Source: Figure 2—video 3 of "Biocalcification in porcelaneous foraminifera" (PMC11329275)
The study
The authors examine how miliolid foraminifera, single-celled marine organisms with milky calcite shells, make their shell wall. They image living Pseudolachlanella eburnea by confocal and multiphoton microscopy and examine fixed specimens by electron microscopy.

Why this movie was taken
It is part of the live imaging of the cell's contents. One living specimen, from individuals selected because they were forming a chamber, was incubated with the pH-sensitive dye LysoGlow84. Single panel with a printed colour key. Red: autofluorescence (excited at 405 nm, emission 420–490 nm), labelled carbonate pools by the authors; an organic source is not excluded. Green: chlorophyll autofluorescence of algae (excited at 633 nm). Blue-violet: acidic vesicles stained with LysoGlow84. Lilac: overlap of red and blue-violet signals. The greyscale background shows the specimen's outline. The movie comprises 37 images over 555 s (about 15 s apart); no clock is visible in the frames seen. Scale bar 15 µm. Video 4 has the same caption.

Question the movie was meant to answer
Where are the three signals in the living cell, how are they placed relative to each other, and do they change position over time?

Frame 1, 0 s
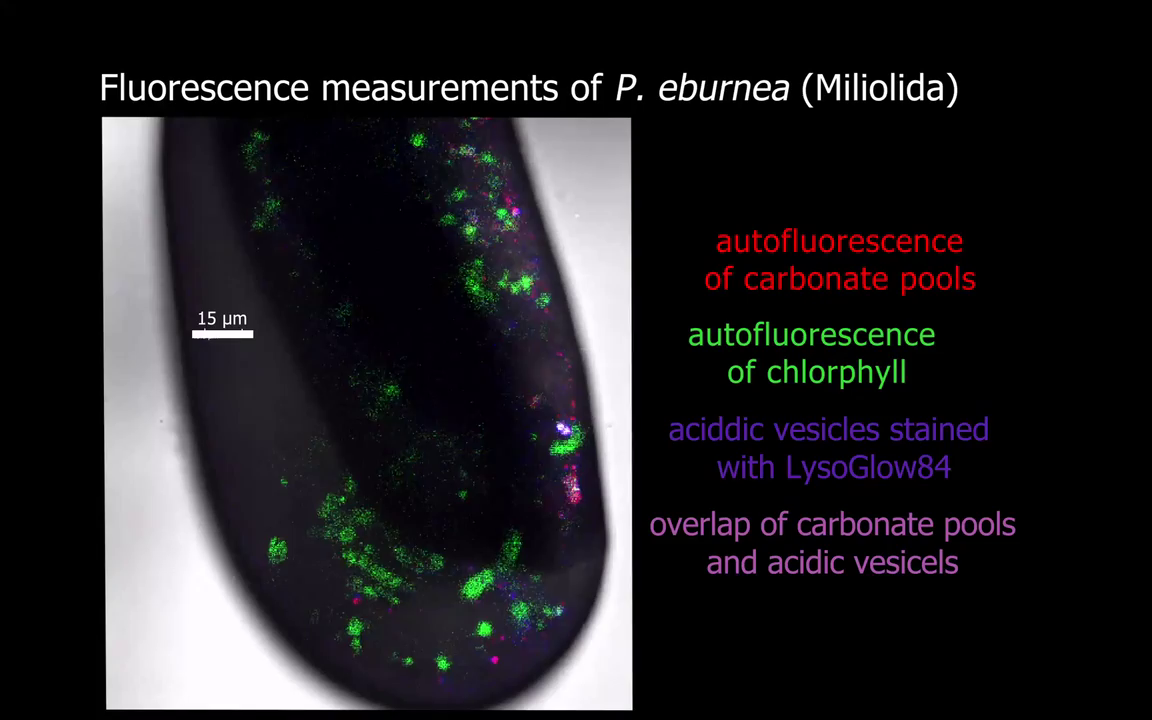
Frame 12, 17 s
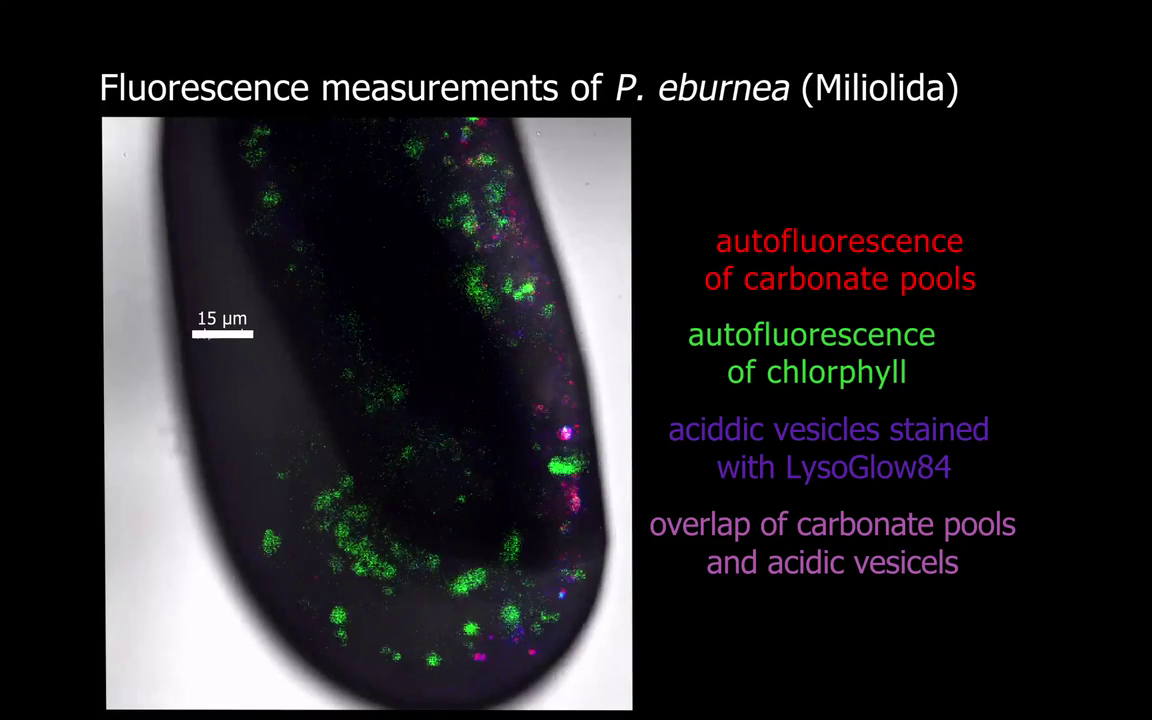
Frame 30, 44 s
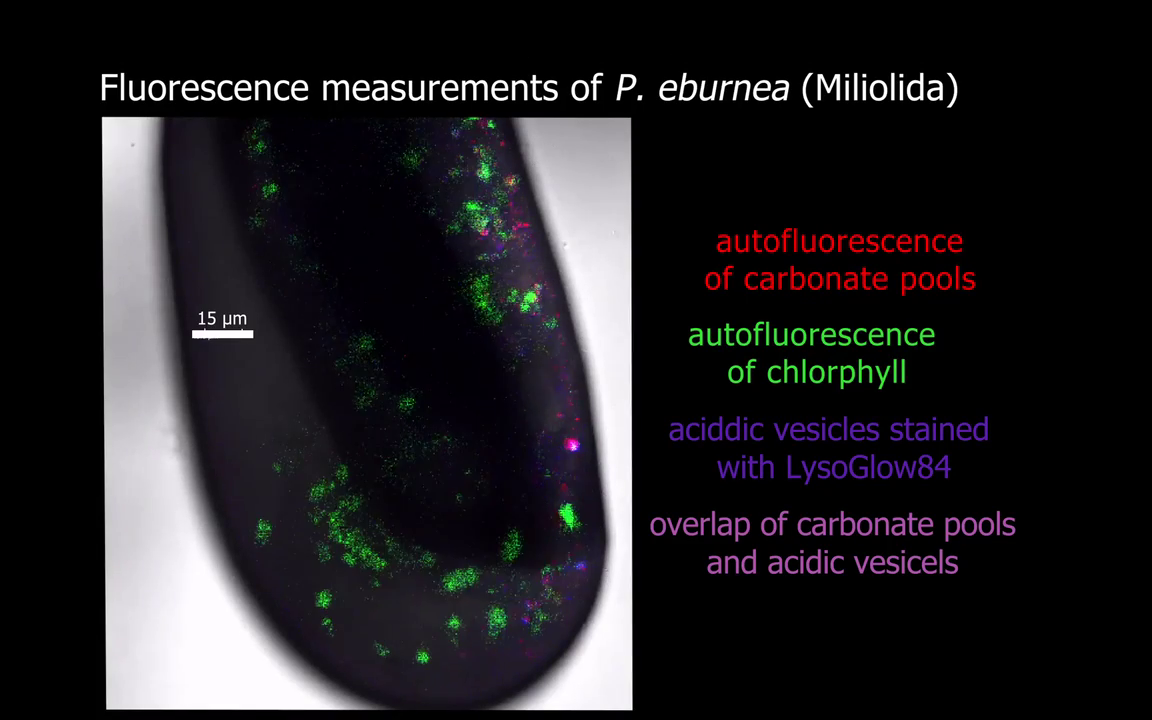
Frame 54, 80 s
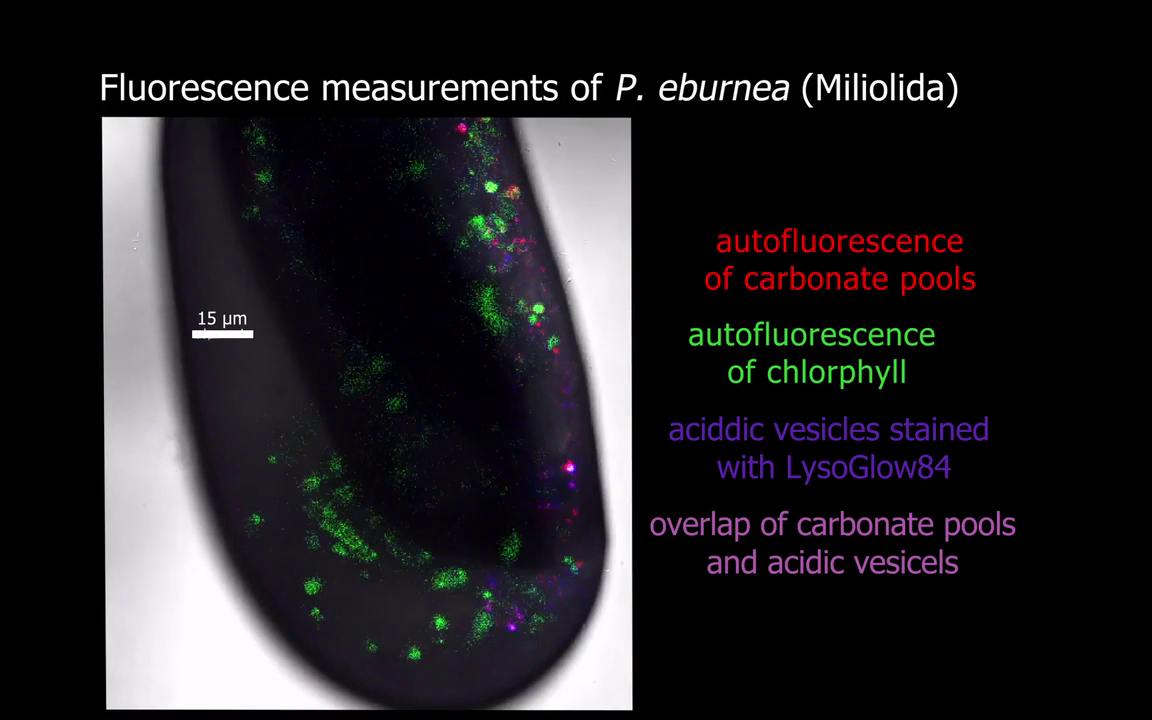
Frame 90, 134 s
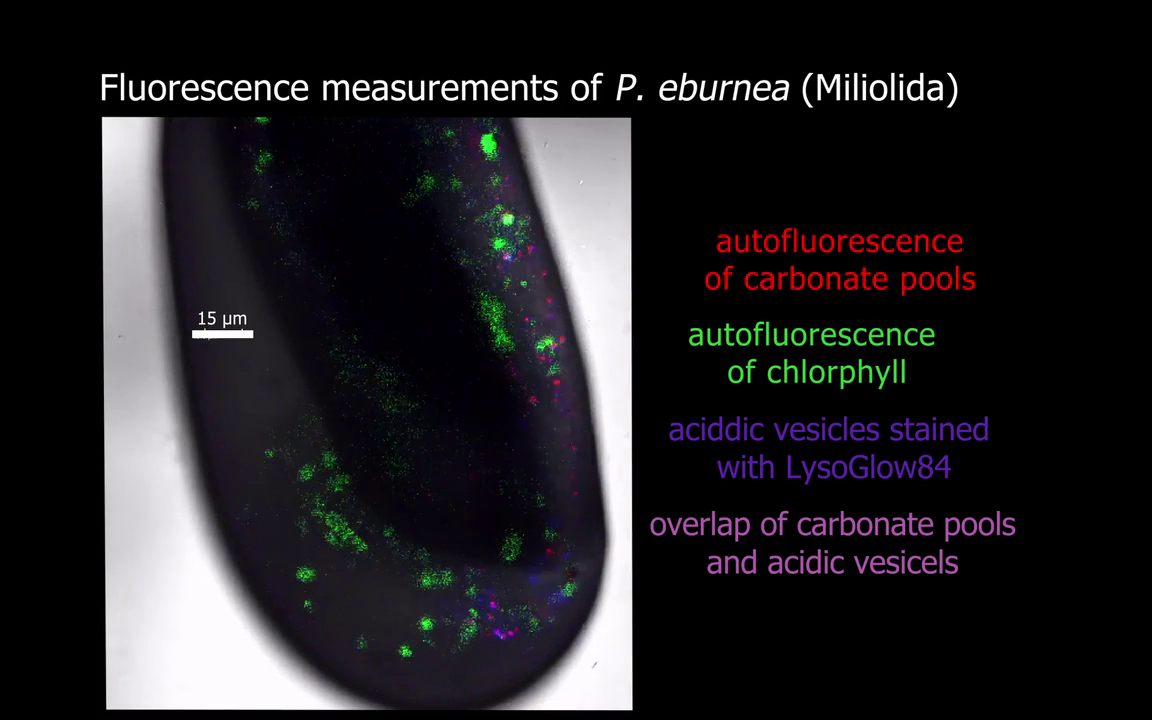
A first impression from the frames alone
Several 'carbonate pools' also carry signal in the chlorophyll window, so they may be broad-spectrum bodies and not simple carbonate stores. Frames: the core of the slow spot looks near-white while its rim shows mainly carbonate signal (about 44-80 s and 374-412 s), including after the neighbouring alga has moved away. Carbonate plus LysoGlow84 alone should look lilac, so a near-white core implies signal in the chlorophyll channel too, unless display saturation creates it. The mixed aggregate is speckled with all three signals (293-347 s), and a body on the flank shows carbonate with chlorophyll at 205-222 s. Established knowledge: partly digested algae and residual bodies often fluoresce broadly. Inference: some labelled pools could be digestive residue, perhaps with a core and a differently labelled rim. The notes called this spot only double-labelled.

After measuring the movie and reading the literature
Some "carbonate pools" also glow like chlorophyll
In one living shell-building single-celled organism, 5 of 15 tracked bodies that carry both the "carbonate" and acid signals also show signal in the chlorophyll channel while others do not; the cause is untested, and digested algae are one candidate.

Porcelaneous foraminifera are thought to carry amorphous carbonate in vesicles to a growing wall. Here a blue autofluorescence, displayed red, is read as that carbonate. The first reader saw a slow flank spot with a white core, which red plus the violet acid dye should not make.

What cannot be tested comes first: the movie has no spectra, dye-free image or chemistry of single bodies, so the cause is open. The one comparable movie gives no clear repeat; red bodies in video 4 carry green in 8% of detections against a null of 13%.

The observation itself holds. The file loops: frames 1-149 repeat images 11-35, so the two quoted windows are one event. For 135 s after the neighbouring alga moves away, the slow spot's core keeps displayed green of 55-166 while its surroundings read 0-2. Magenta bodies in the same movie, nearly as red and blue, read 0-10. Among unsaturated pixels of equal redness, the mixed aggregate has median green 74 and the composite body 115, against 0 in two control sets; the slow spot reads only 10 there, its green lying in the brighter, partly clipped core.

Counted as tracks, 6 of 16 red-and-blue bodies are green-positive. One looks like an alga, leaving 5 of 15, in one specimen. Time-shifted positions give 0.70 on average and never reach 6 in 30 shifts. Three measurements narrow the claim. Red-and-blue tracks are not significantly greener than red-only ones (6 of 25 vs 2 of 17, p=0.44). The brightest bodies other than the slow spot lack green. One convoy track reads 72, then 0. The claim is therefore about a few bodies, not about carbonate pools in general.

The core-and-rim appearance is mostly not structure: red-to-blue displacement grows with speed (r=0.77 and 0.81), as expected if channels are scanned in turn.

My inference, about 45% for the slow spot and aggregate, is acidic digestive or residual bodies with algal material. Acid staining and nearby algae fit, and lysosomal residue elsewhere fluoresces broadly. An algal fragment attached to a carbonate vesicle (30%) fits nearly as well. Laser scatter is less likely, as the shell-wall bands show no green excess.

The paper partly contains this. It says organic sources are not eliminated, and Figure 2C2 shows evidently this spot, white, arrowed as both ACC and acidic vesicle. Its elemental spectra cover cytoplasm areas, not single bodies. What remains new is the count and the internal controls: a known confound in a new setting.

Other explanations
1. Chloroplast fragment or small alga attached to or inside a carbonate-bearing acidic vesicle (30%). FOR: algae near; green core smaller than red; one of the 6 green-positive tracks is alga-like. AGAINST: green and blue nearly co-centred (within 1.6 px) for images 17-22. The movie cannot separate this from digestion.
2. Broad emission or bleed from a very bright source (13%). FOR: the slow spot is clipped in red and blue (12-53% of central pixels in at least one channel in every image), so its true brightness is unknown; at moderate red its green is only 10. AGAINST: unsaturated aggregate and composite have G 74 and 115 where controls have 0, so fixed linear crosstalk does not explain those.
3. 633 nm laser scatter from a mineral grain into a window opening at 640 nm (5%). Would suit a carbonate store. AGAINST: no green excess in bands just inside the bright edge, covering the shell wall (median G minus mean of R and B -2.0 to -8.5); Table 1 opens at 650 nm. A compact grain could still scatter more than the wall.
4. Display saturation or compression (under 2%). AGAINST: magenta controls, checks.
5. Out-of-focus alga by chance (about 3%). AGAINST: ring G 0-2 over 135 s; 0 of 30 time shifts reach the count.
Core-rim colouring alone: largely scan lag.

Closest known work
NEAREST, PMC11329275 (source; opened): same bodies and an explicit organic-source caveat; no three-channel bodies counted. What is left as new is the count (5 of 15 in one specimen) and the within-movie controls.
PMC10624656 (opened): microglial lysosomes hold lipofuscin-like material fluorescing across the spectrum and confounding confocal labels; same kind of confound, other cell, no carbonate.
PMC5094710 (opened): Amphisorus not fed because "digestive remnants can create artifacts during microscopic observation"; a general warning.
PMC10569721 (opened): retained, moving and partly degraded chloroplasts in the miliolid Hauerina diversa; no acid or carbonate channel.
PMC6119597 (not opened, abstract title and opening): live-cell probe problems in foraminifera hosting algae.
Dubicka 2023, cited for the ACC reading: not found by search.

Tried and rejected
The two time windows as independent repeats: same images. Saturation as the cause of white: magenta controls. Fixed linear bleed: matched unsaturated pixels, though not excluded for the clipped slow spot. Core-rim as layered structure: largely scan lag. "Brightest bodies are green": withdrawn, driven by the slow spot alone. "Enriched over red-only bodies": withdrawn, detections are not independent and the track test is not significant. A check's panels used wrong coordinates and are replaced by a check. Pixel-speckle correlation was not used (compression adds shared noise). The paper was first read at a check, before measurements were complete.

